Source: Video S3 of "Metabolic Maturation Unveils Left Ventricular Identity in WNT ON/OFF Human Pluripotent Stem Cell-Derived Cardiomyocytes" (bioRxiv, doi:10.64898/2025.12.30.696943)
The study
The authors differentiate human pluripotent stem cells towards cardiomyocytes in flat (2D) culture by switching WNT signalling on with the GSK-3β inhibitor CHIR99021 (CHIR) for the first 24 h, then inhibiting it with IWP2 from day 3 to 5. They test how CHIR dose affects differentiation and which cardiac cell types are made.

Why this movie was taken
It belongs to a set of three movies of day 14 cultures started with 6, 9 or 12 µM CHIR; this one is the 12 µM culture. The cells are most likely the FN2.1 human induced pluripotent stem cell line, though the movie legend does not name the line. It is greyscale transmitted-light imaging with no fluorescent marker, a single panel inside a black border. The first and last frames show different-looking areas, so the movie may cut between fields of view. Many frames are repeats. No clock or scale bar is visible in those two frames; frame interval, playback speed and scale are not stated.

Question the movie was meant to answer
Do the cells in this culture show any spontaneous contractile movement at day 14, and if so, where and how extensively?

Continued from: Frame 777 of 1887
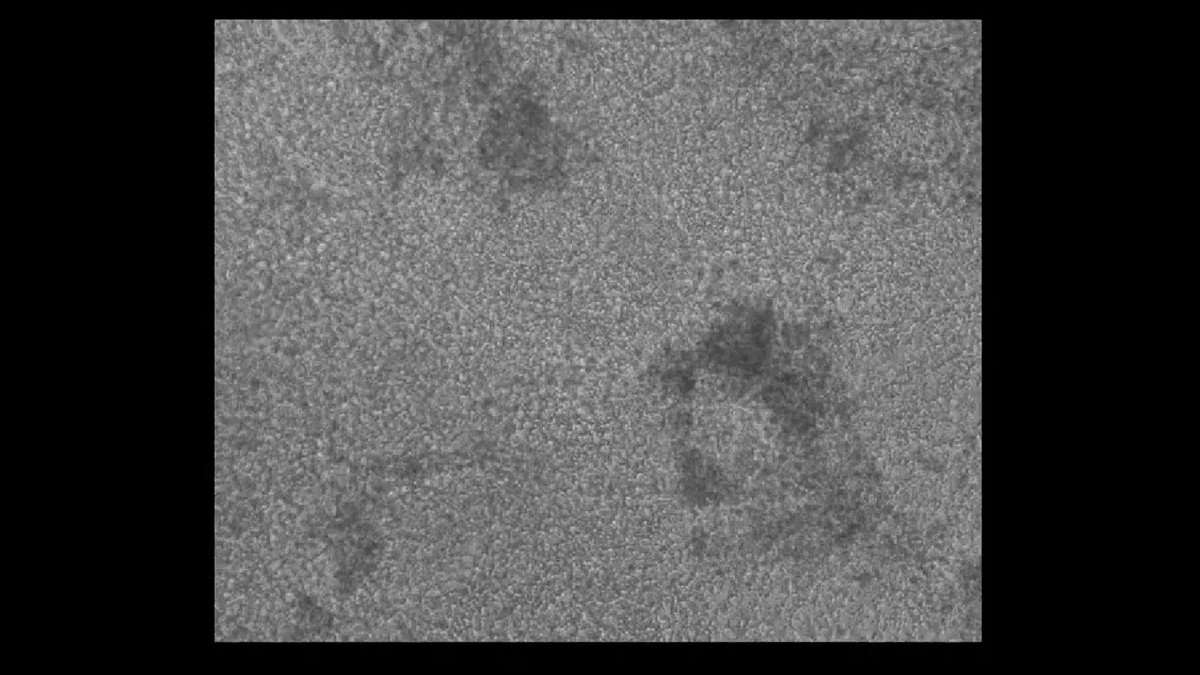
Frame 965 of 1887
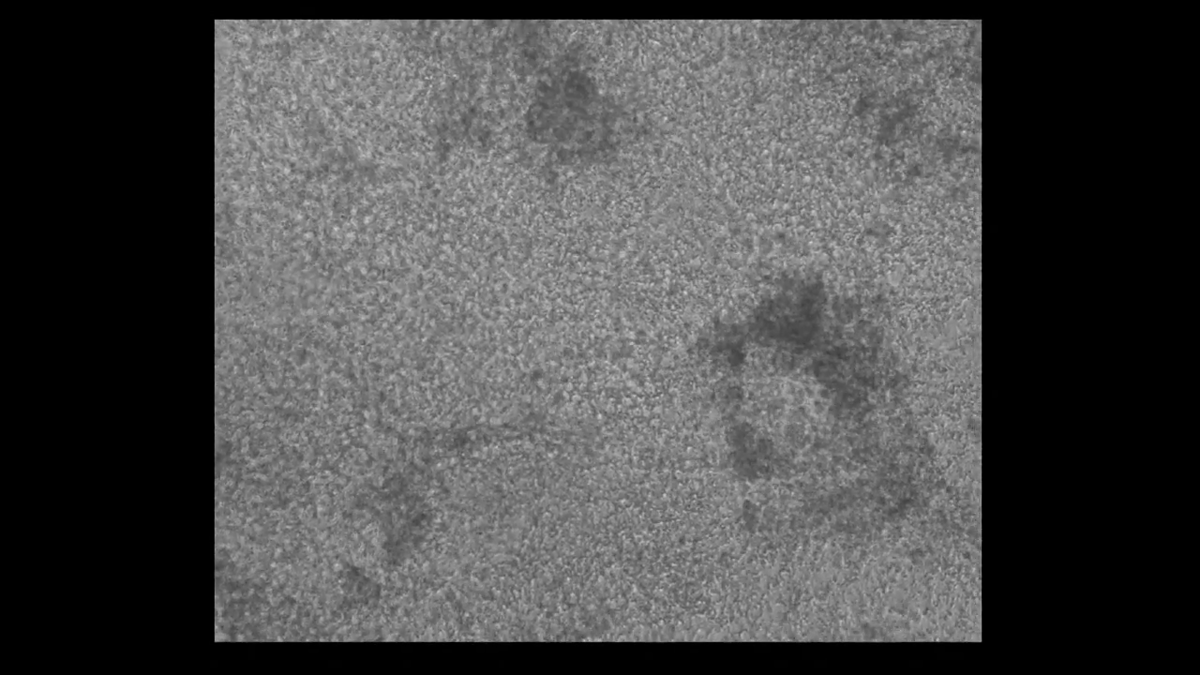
The dense loop swings with every beat. Once the dish has finished moving, six beats follow about 32 frames apart. In each, the loop and the sheet around it jerk sideways by up to about 3.5% of the field width, return through rest, swing about two-thirds as far the other way, and settle. The far corner of the field moves only about a third as much, so the spacing between the loop and the distant cells widens and narrows, which moving the dish would not do.

The loop and its thinner granular centre travel together, and the loop does not clearly narrow or reopen. It therefore looks more like tissue carried by a beating sheet than the source of the beat, although cardiomyocytes within it could be contributing. The mound and the small cluster swing by smaller amounts in the same rhythm, so piled and flat tissue behave as one mechanically connected layer. The first jerk and the rebound are in opposite directions, which fits different parts of the sheet pulling in turn, or elastic recoil that overshoots.

A thin streak runs from the small cluster partway toward the loop. It may be cells or matrix aligned by repeated tension, or a shallow fold.

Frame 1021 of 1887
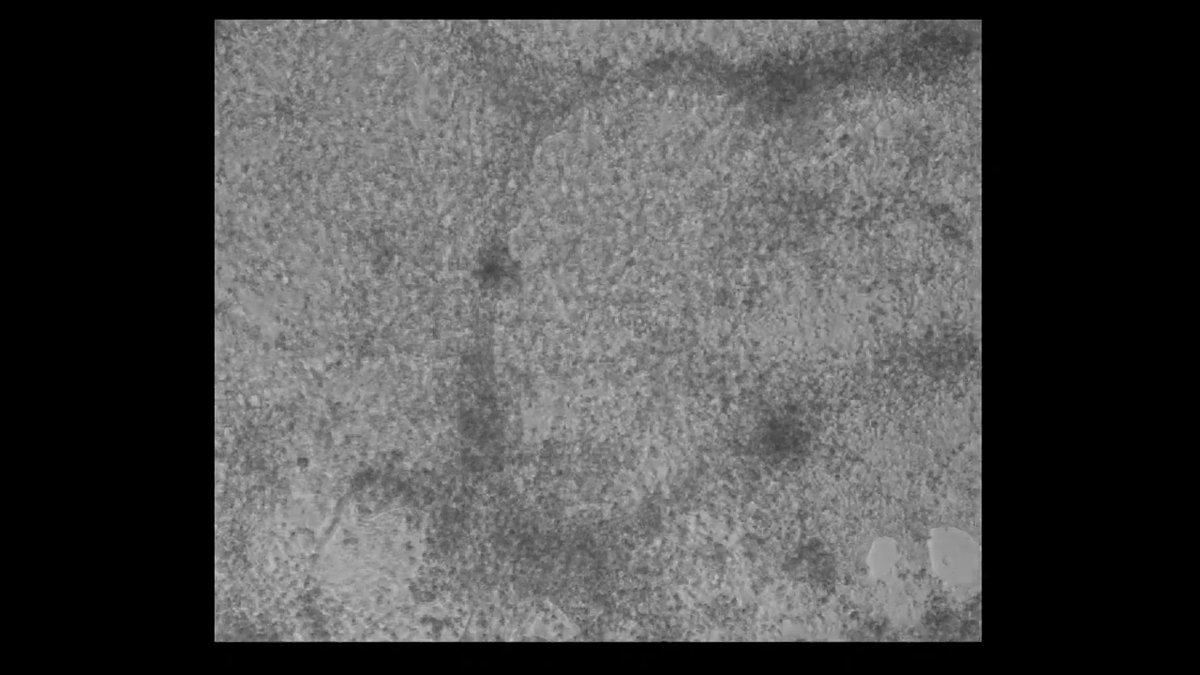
The dish is moved twice here, but the tissue beats at both stops. At the first stop, the dense loop comes to lie beside a new hook of piled-up cells. Both then sweep sideways and back in one large beat, the hook and the sheet beyond moving farther than the far corner, so it is not the dish alone.

At the second stop, the culture has a different architecture. Cells form a branching cord with a compact knot, and its smooth inner edge curves around granular sheet. Tension along connected cells or matrix could hold such a cord taut, though a fold could look similar. Nearby are two sharply rounded gaps, probably bare dish where the sheet has retracted or detached.

A beat passes through this area too, on the same interval of about 32 frames: the knot, cord and gaps are drawn one way by unequal amounts and then start to swing back past rest. Beside a thin patch, a curved strand almost vanishes while the tissue is pulled and becomes thick and dark as it rebounds. It is probably a fold or bundle that is stretched flat and then buckles, so it reports local strain during the beat.

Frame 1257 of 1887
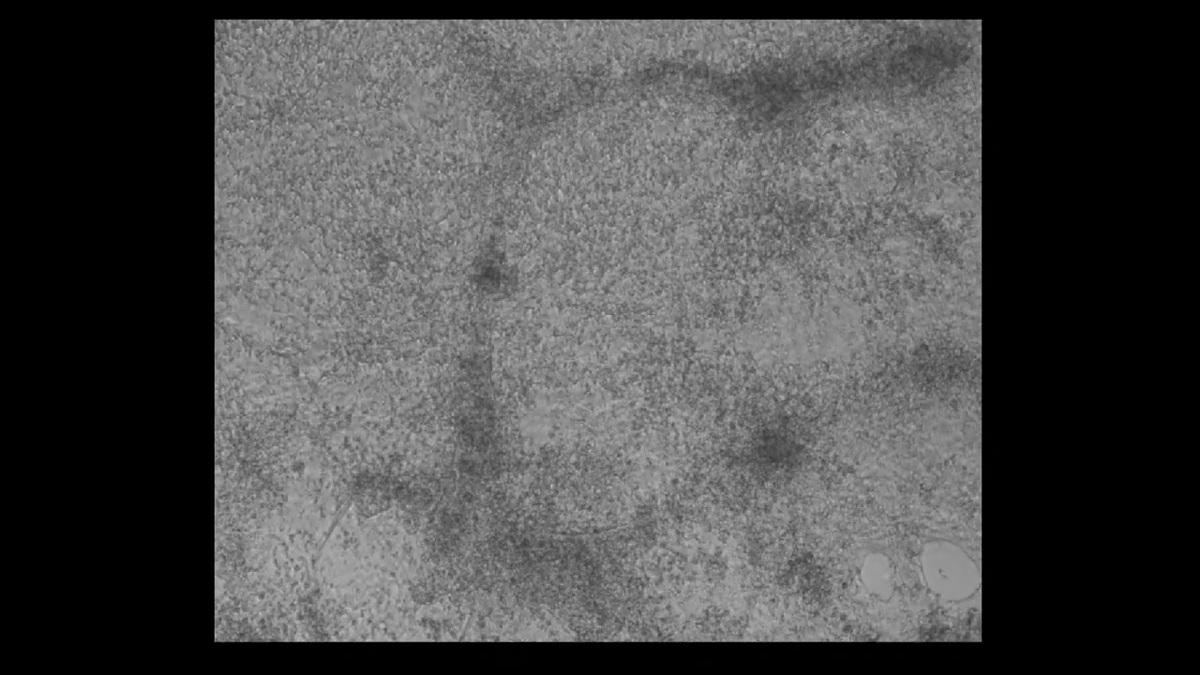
The sheet beats seven more times here, about 32 frames apart, and the cord, knot and gaps all take part. Each beat starts at the knot and the branch above it, which jerk away from the two rounded gaps by about 1.7% of the field width. The gaps and the dense cluster beside them follow slightly later and farther, about 2.6%, toward the cord. The whole sheet then swings back past rest to the other side and settles. The tissue between knot and gaps is therefore first stretched and then drawn in.

The lag between cord and gaps is about 4 frames, an eighth of the beat interval. It is what activation spreading through gap junctions from the cord side toward the gaps would give, though a purely mechanical delay through the tissue, or unequal anchoring, could look similar. The cord's lower end moves least, so it is probably held down more firmly. Cardiomyocytes shortening and relaxing remain the likeliest cause, with many neighbours towed.

The curved strand fades at each pull and thickens at each rebound in the first few of these beats, as expected of a fold that is stretched flat and then buckles. Later it stays thinner as focus changes, and the gap rims look sharper for the same reason, so I would not call that remodelling.

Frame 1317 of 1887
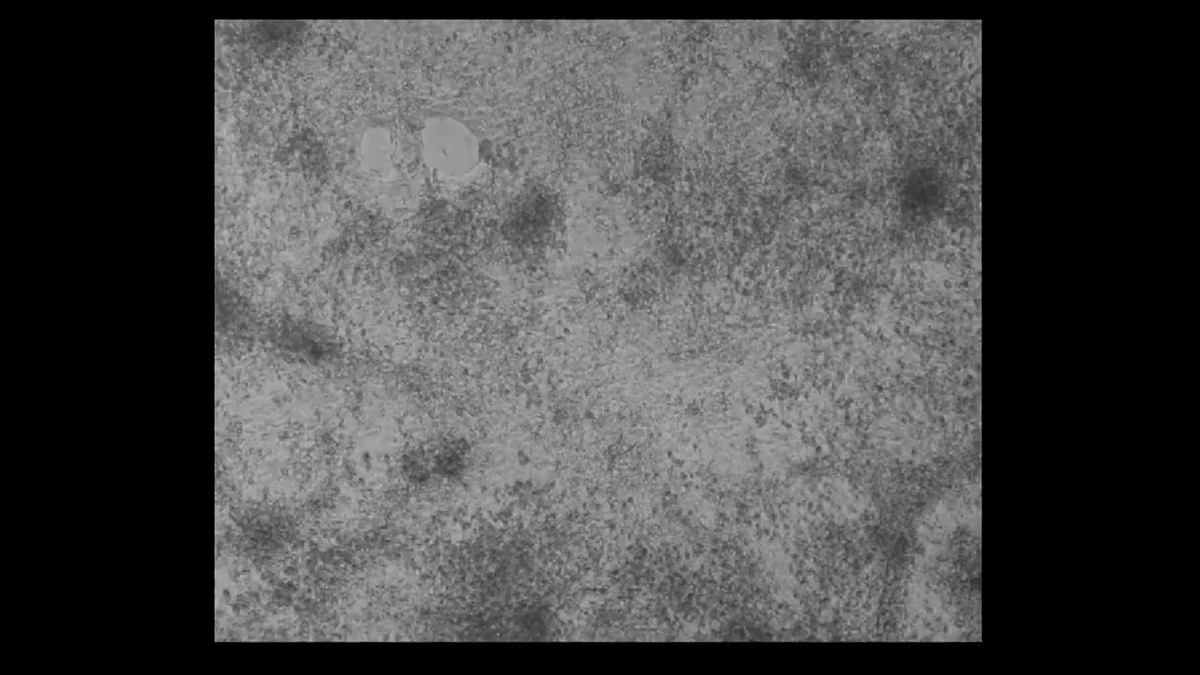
One complete beat and the start of another show how this sheet deforms. The knot and the branch above it move first, away from the two rounded gaps. The gaps and neighbouring dense clusters are then pulled toward the curved cord, farther than the knot moved. All of them swing back past their resting places to the other side, and then return almost exactly and lie still until the next pull. The cord's lower end moves the same way but only about a third as far as the gaps, so the tissue between shortens and recoils, as expected if cardiomyocytes contract and relax within a connected sheet.

A second pull follows about 32 frames after the first and is caught by the next move of the dish, so its recovery is not seen. The steady interval, the order of movement from cord to gaps and the full return to rest match the earlier beats in this area. The active muscle may lie beyond the cord, on the side away from the gaps, since the first jerk points that way, but that is a guess. The dish then travels past the gaps to adjoining clustered, streaked tissue, which cannot yet be scored.

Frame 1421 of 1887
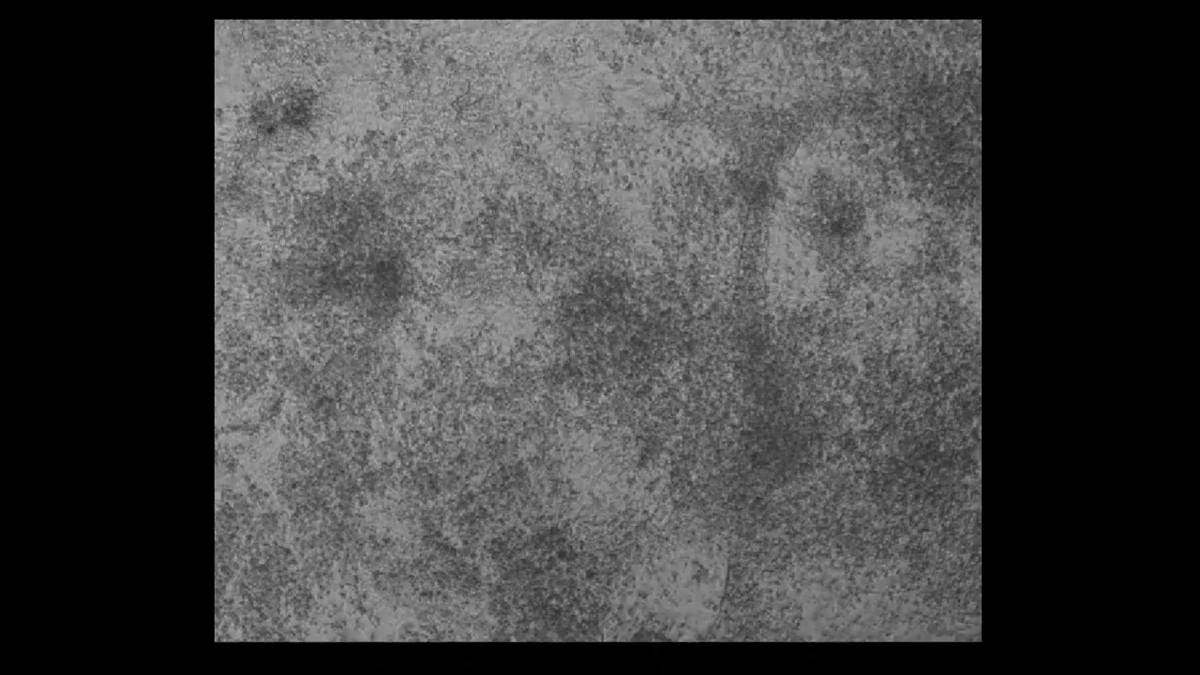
The adjoining tissue beats on the same interval, so the mechanically active region extends well beyond the cord and gaps. Three beats follow about 32 frames apart. In each, the two gaps, the compact dark mound across the sheet and the small paired cluster are pulled by about 2 to 2.5% of the field width, swing past rest to the other side, and in the first two beats settle fully. The third is cut off by the next move of the dish. The tissue around a thin pocket at the edge of the field hardly moves throughout, and the narrow dense strip beyond the gaps moves less than they do, so the sheet is not sliding as one piece and shaking of the dish is not the cause.

Repeated recoil fits cardiomyocytes shortening and relaxing, with junctions and matrix towing a wide sheet. The gaps start to move slightly before the tissue nearer the pocket, which again fits a beat arriving from the cord side, or force taking time to pass through the sheet. The pocket border is probably better anchored or holds few coupled cells.

The move exposes a long dense band beside the thin pocket, which holds a compact cluster. Steady tension may shape these borders, but this view cannot yet be scored for beating.

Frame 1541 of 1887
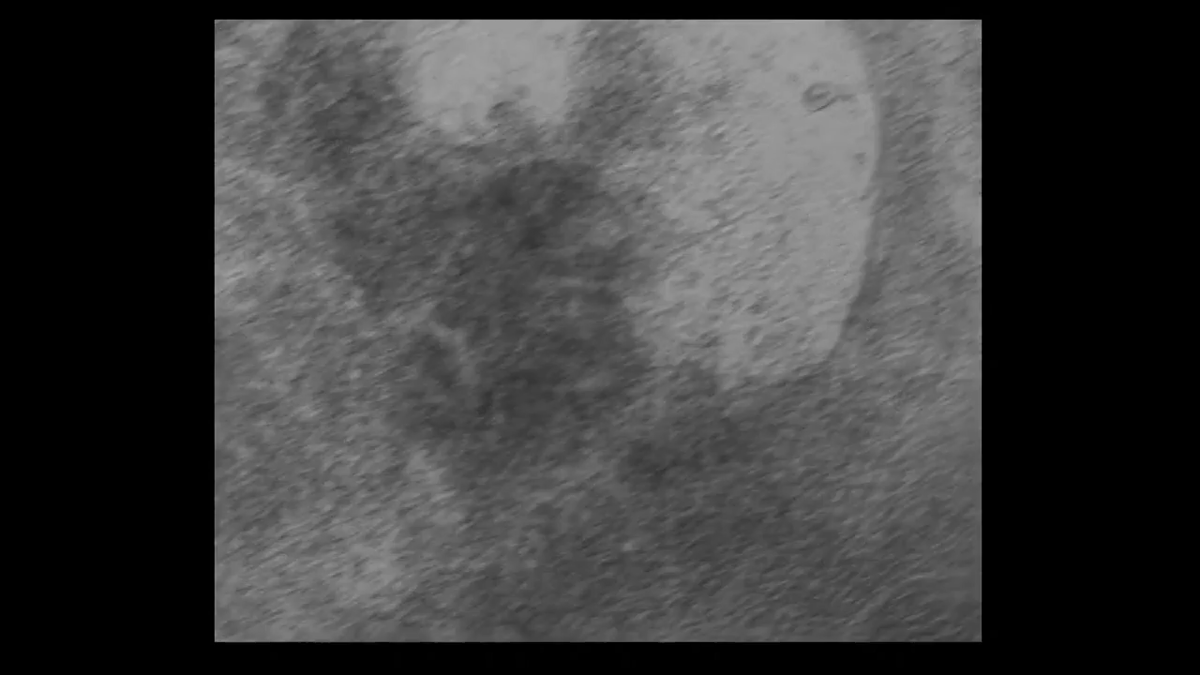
Beating falls off toward the edge of this culture. Before the dish first moves, the small paired cluster is pulled away from the thin pocket by nearly 2% of the field width while the pocket itself stays fixed, so the rhythm of the last area continues and stops short of the pocket. The recoil is not seen because the dish moves on.

At the next stop, a compact knot, the broad mound beyond it and the sheet between them stay still for longer than one beat interval, even when a beat should have been due. Only a slight drift of the whole field follows, which is the dish. This region is therefore quiet at the moments sampled, and probably holds few cardiomyocytes, or is poorly coupled to the beating sheet or firmly anchored. The cells on one side look embossed, probably because of oblique light near the well edge, so this is not evidence of thicker tissue.

The dish then returns to the thin pocket and its compact cluster, which keep their form and hold still, while tissue at the far corner begins to shift just before the last move. That move reaches a dense mound between two thin, pale areas. The larger has scattered cells inside and a smooth curved rim, which fits a sheet drawn back under steady actomyosin tension, though poor attachment or cell loss could also leave it. Travel blur prevents scoring contraction.

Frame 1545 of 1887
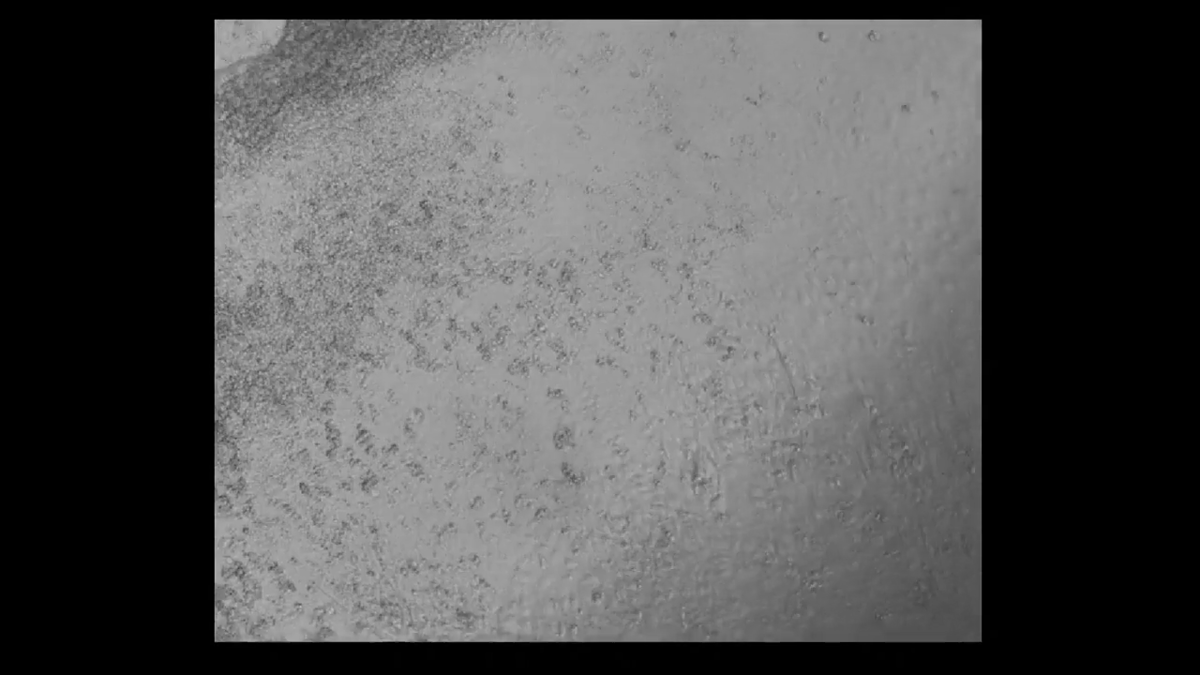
The culture did not thin out in this interval; the view jumped to a different area, where the tissue grades from a dense band into sparse cover. Beyond the band, cells or their remains lie as small, separate granular clumps on a smooth, pale background that is either bare dish or very thin, spread cells. My description of the culture as confluent therefore holds only for parts of it.

The clumps are probably small surviving groups or dying, rounded cells, but without a viability marker they cannot be told apart. Uneven seeding, cell loss during differentiation, or retraction of the neighbouring sheet could each leave such a margin. The dense band borders another pale area with a rounded edge, possibly the curved gap just seen, though the jump prevents tracing it.

Isolated clumps would have little tissue through which to pass a beat. They hold position once in view, but far too briefly to call this area quiet.

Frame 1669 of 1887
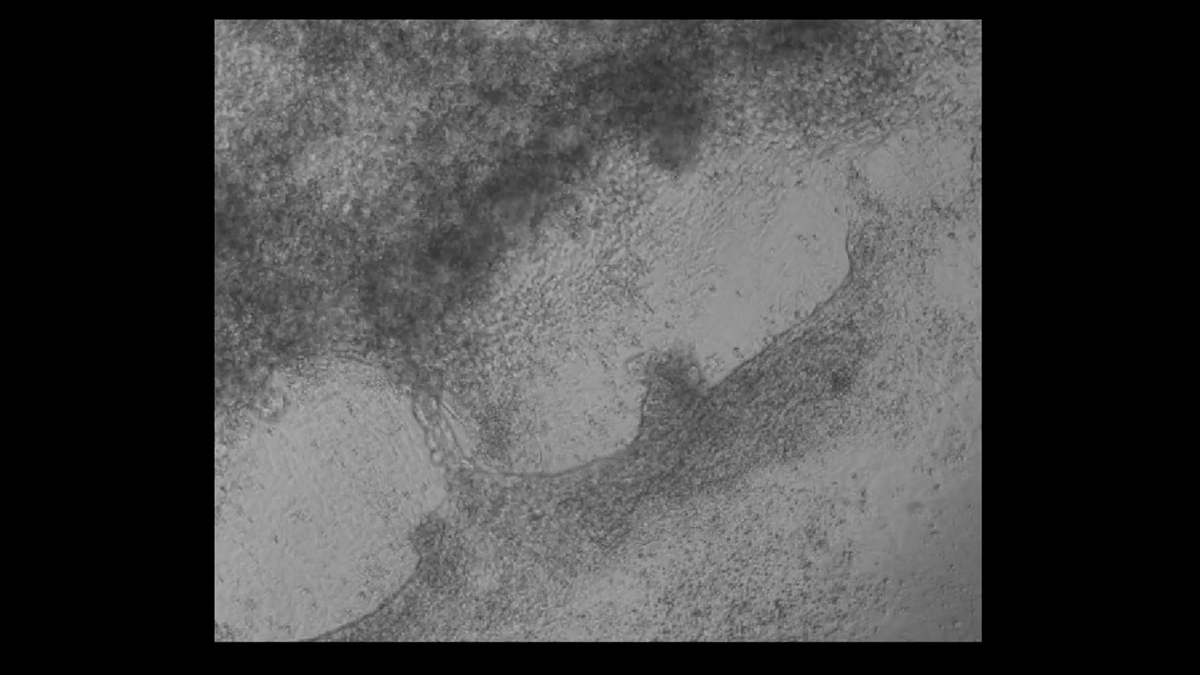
The thick tissue beyond the gaps beats, and the band beside them does not. The dish is first moved back across the band: the scattered clumps and the dense band now appear together, so the sparse area at frame 1545 was the margin of this same sheet, not a separate region as I implied. Beyond the band, smooth-rimmed gaps separate it from much thicker, layered tissue, joined by thin, partly beaded strands. These strands are probably cells and matrix left bridging the gaps as the sheet retracted under steady actomyosin tension, though the retraction itself is not seen.

Once the dish is still, the thick tissue is pulled away from the band by up to about 1.4% of the field width, recoils slightly past rest, and settles. The same pull begins again about 32 frames later, at the end of the interval, and what looks like the tail of an earlier beat precedes it. The strands are dragged about half as far and splay, while the band, the far gap rim and the scattered clumps stay fixed. Cardiomyocytes in or beyond the thick tissue are therefore probably stretching this bridge rhythmically. The band and margin show no beat of their own, either because they lack coupled muscle or because they are anchored.

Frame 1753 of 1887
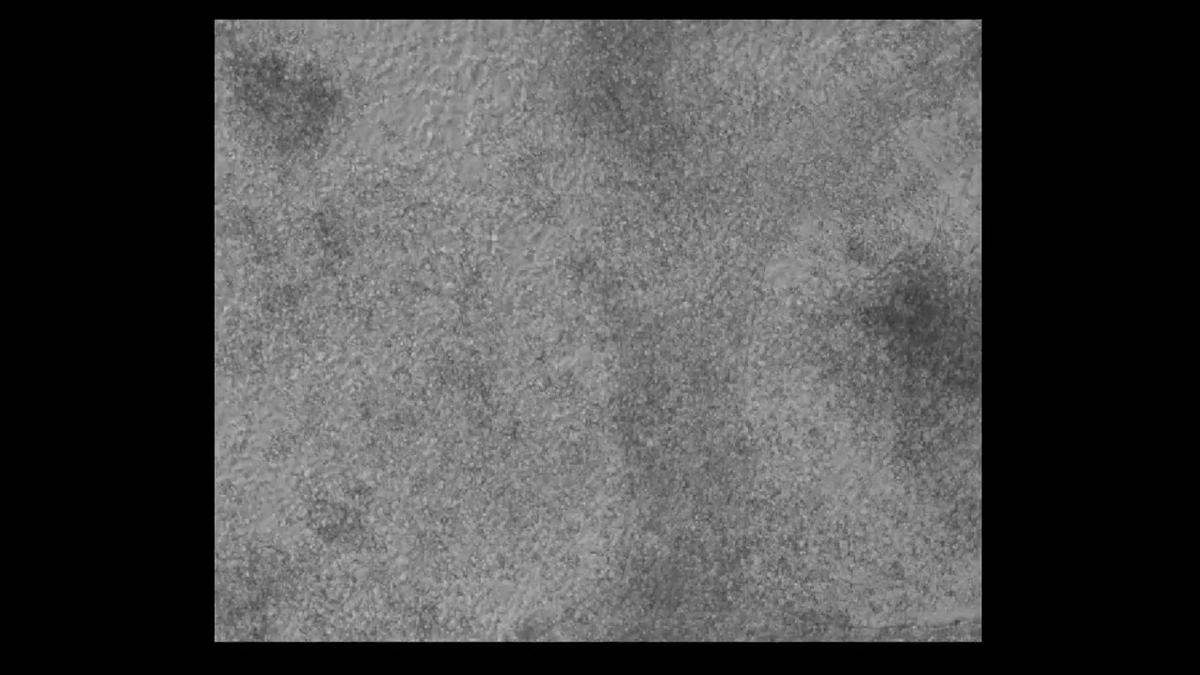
The thick tissue beside the gaps keeps beating, which confirms the pull seen at frame 1669. The dish is first moved to show more of this tissue. Two beats follow, about 32 frames apart: the lobes and the paler sheet beyond them are drawn away from the band by about 1.6% of the field width and recoil past rest, settling fully after the first. The dish is moved during the second. The bridging strands are pulled about a third as far each time, while the band across the gap stays fixed, so the bridge is stretched and released with each beat.

Movement is greatest in the sheet farthest from the gaps and fades toward them. The pulling cardiomyocytes therefore probably lie deeper in this tissue or beyond it, and the lobes at the gap edge may be partly towed. The gaps seem to interrupt the mechanical link to the band, and perhaps the electrical one too, but the movie cannot show that.

The view then jumps to a more even, granular carpet with scattered dense mounds and no open gaps of the kind just left. The tissue has not closed those gaps; this is another part of the culture, showing again how unevenly the cells cover the dish. It has been seen too briefly to score for beating.

